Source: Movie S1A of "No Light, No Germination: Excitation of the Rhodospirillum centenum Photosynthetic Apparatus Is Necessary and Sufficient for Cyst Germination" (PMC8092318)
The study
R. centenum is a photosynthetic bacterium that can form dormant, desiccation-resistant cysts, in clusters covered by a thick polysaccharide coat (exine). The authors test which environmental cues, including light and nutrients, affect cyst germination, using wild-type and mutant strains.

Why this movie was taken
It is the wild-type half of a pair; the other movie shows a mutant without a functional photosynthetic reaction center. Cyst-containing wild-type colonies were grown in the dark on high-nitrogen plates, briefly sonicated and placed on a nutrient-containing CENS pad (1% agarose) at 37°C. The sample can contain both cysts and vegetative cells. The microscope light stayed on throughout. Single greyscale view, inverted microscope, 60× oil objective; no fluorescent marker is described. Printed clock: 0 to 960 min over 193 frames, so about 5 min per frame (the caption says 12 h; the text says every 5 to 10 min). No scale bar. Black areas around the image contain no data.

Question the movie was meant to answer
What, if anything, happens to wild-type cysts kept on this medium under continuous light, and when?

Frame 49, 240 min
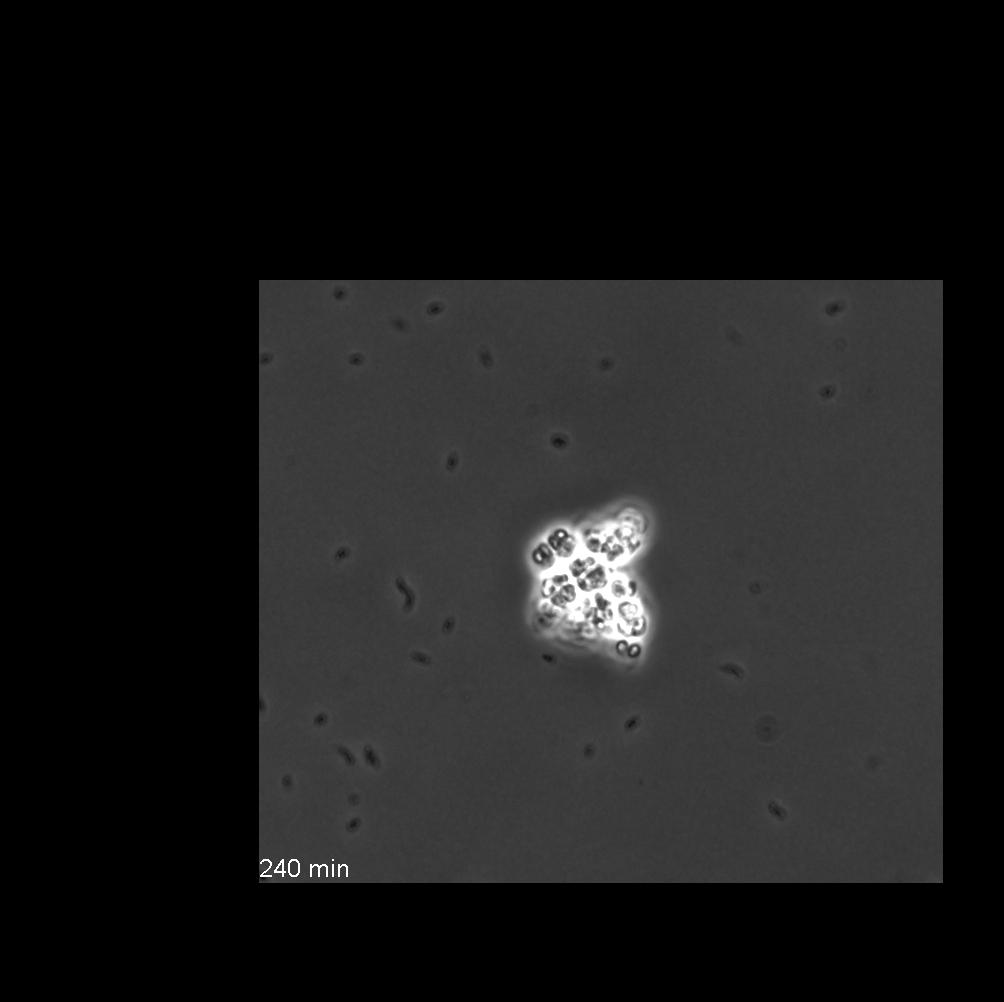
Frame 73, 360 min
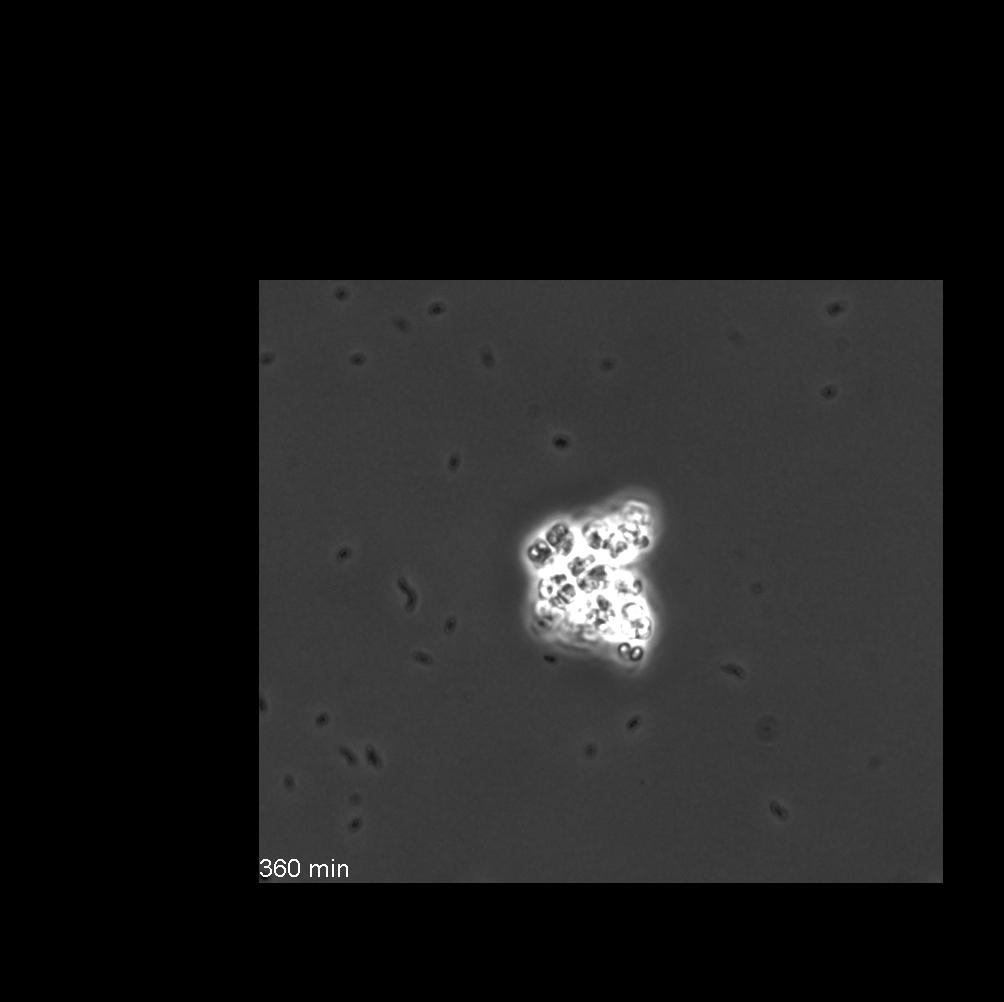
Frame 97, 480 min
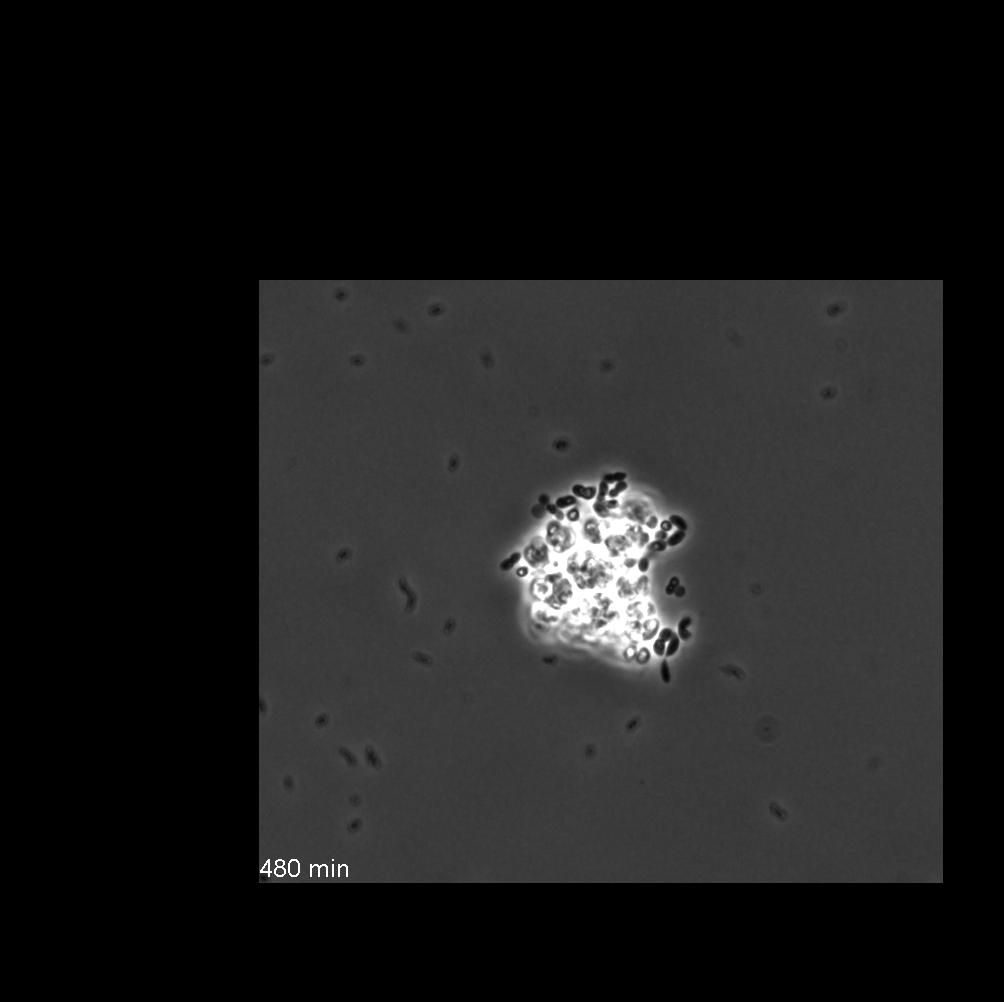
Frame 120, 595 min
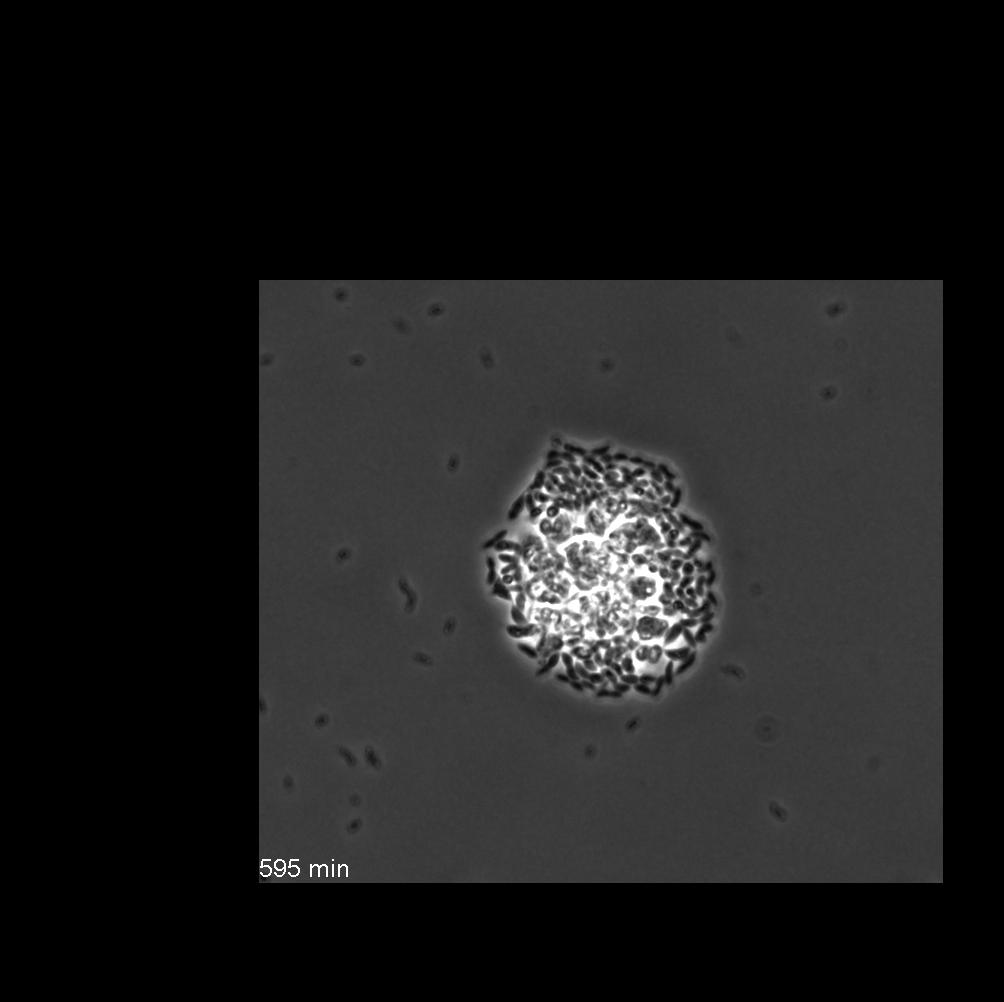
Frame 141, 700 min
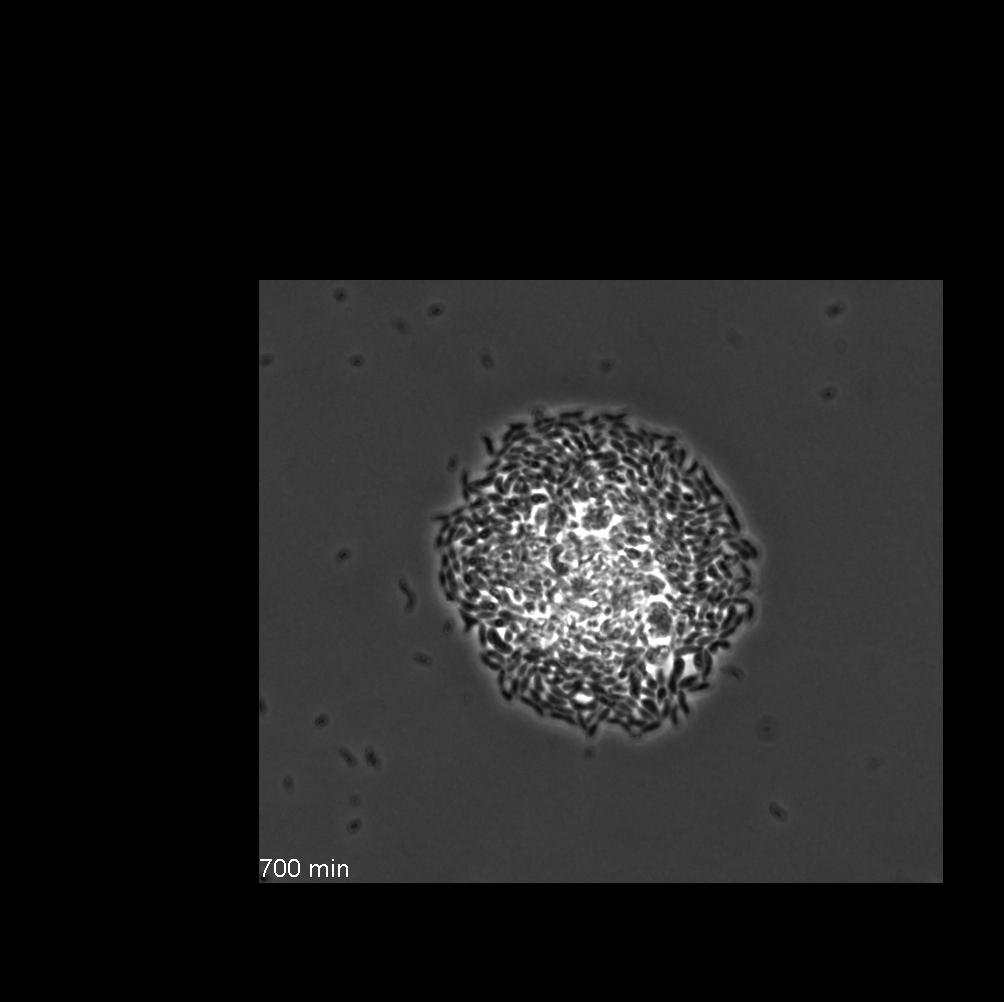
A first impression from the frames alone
Cysts probably multiply inside the closed coat, so packets release more cells than they visibly held. Seen: the cluster starts as about two dozen rounded cells. The upper lobe shows only a handful, yet by frame 99 it is bordered by a few tens of dark cells, most of them arriving within minutes, while most other packets stay closed. Before opening, central packets change from clear quartets (frame 49) to rounded, finely subdivided balls (frames 94-110). One of the first free cells is already constricted at frame 83, about 20-25 min after the first exit. Inference: growth and at least one round of division may occur inside the exine, so emergence would be a late step and not the start of growth. Cells hidden in other layers at the start could also supply the extra numbers.

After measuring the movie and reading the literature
Some cysts probably start dividing before coat opens
Dormant bacterial cysts in this movie swell for over six hours and then come out of their shared coat in bursts, and about 5 of 19 early leavers are already two-lobed, which fits an earlier report of division before exit but does not show that the cysts multiplied inside.

A cyst cluster of this bacterium is several dormant cells packed under a shared polysaccharide coat. The first reader proposed that cysts multiply inside the closed coat, so packets release more cells than they seemed to hold. The tests that would decide this, cell counts in 3D and a septum or DNA label before exit, cannot be run on this movie. The release pattern is real, the counting argument is weak, and the main idea is already published.

What is seen. Nothing leaves until 385 min (frame 78). A trickle follows, then one burst in the upper lobe: about 12 free bodies at frame 97 and 25-28 at frame 98, 5 min later (by eye). Dark-cell area rises from 1282 to 2262 px over frames 97-99 and then stays flat for 45 min. The clock is even, lateral drift is negligible and no frame repeats.

Is it multiplication? Division after exit cannot supply the burst: one traced cycle took roughly 75-100 min and colony area doubled every 147 min. But a burst shows rapid release, not division inside. I count 40-45 lobes at frame 1, not two dozen, some blurred in another layer. Packets turn from clear lobes to mottled balls, yet storage granules could look similar and the image saturates.

Shape is better evidence, but thin. Of about 19 bodies leaving in frames 78-95, 5 are clearly two-lobed at or soon after exit, 3 are ambiguous and about 11 show no constriction. Only 2 of 19 were followed to a deep pinch or separation, and two others did not divide in 65-75 min. Some two-lobed bodies could be neighbouring cysts leaving together. So division before exit holds, at most, for some cells.

Control. In the mutant movie nothing emerges by 690 min, yet its cluster grows by 32%. The wild type grew 39-54% from frame 1 to 77, or 31-39% from frame 25 (different measures). Swelling therefore does not show division. There is no second wild-type movie.

Literature. The source paper uses the movie only to show germination in light (figures). The same laboratory's 2020 paper states that pairs emerge together, 'indicating that cells divide before hydrolysis' of the coat, and cites the same in Azotobacter.

Judgement. That some cells begin dividing before exit is probable (70%); that extra division explains the numbers is not shown (35%). Several rounds per packet would be new (15%) and is untested here.

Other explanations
1. Hidden cells in other layers were already present at 0 min. For: blurred lobes and 40-45 visible lobes at frame 1. Against: 5 of 19 two-lobed early leavers, though this is weak. About 80% that it contributes, about 40% that it alone accounts for the numbers.

2. Mottling is PHB storage granules or cell rearrangement, not new cells. For: cysts hold many bright granules, and bright spots are present from frame 15. Against: nothing decisive. About 45% that it accounts for most of the texture.

3. Two-lobed leavers are pairs of neighbouring cysts released together. For: cysts sit in pairs at frame 1, and most two-lobed bodies were not seen to separate. Against: 2 of 19 deepen a waist and pinch. About 35% for most of them.

4. Division after exit supplies the burst: rejected (5 min against 75-147 min).

5. Background vegetative cells moved in: under 3%; they stay fixed while the cluster opens.

6. Swelling proves division: rejected. Wild-type outline grew 39-54% from frame 1 to 77 (thresholds 75-100), or 31-39% from frame 25 after drift settled; the non-germinating mutant grew 32% by a texture measure.

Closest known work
PMC7117780 (PLoS Genet 2020, text opened; its Fig 2 and S1 Movie not viewed). Same laboratory and species, time-lapse on CENS agar: 'Typically, pairs of cells emerge together from cysts indicating that cells divide before hydrolysis of the exine polysaccharide extracellular wall', first exit about 5.5 h after slight swelling, replication genes (DNA polymerase III, parB) up at 2-2.5 h. It also cites Azotobacter vinelandii cysts dividing just before exine rupture and starting DNA synthesis before emergence; I read that work only through this citation. Same: late exit, swelling, division before coat opening. Different: it speaks of pairs, and first exit here is at 6.4 h. Left as new: only the possibility of more than one division round per packet, which this movie does not show. PMC8092318 (source paper, opened) reports germination but not division. Other searches gave nothing closer by title and abstract.

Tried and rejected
Automatic counting: halo saturates and touching cells merge (5 and 10 objects where I count about 12 and 25-28). Swelling as evidence of division: the mutant swells too. Splice, duplicate frame or drift behind the surge: rejected. Division after exit as the source of the burst: rejected. Correction to my first report: the wild-type outline figure of 34-39% was wrong for frames 1-77 (it is 39-54%; 31-39% from frame 25), and 'many' cells constricted at exit is narrowed to 5 of about 19. The background column of a check included empty black margin and is not used.

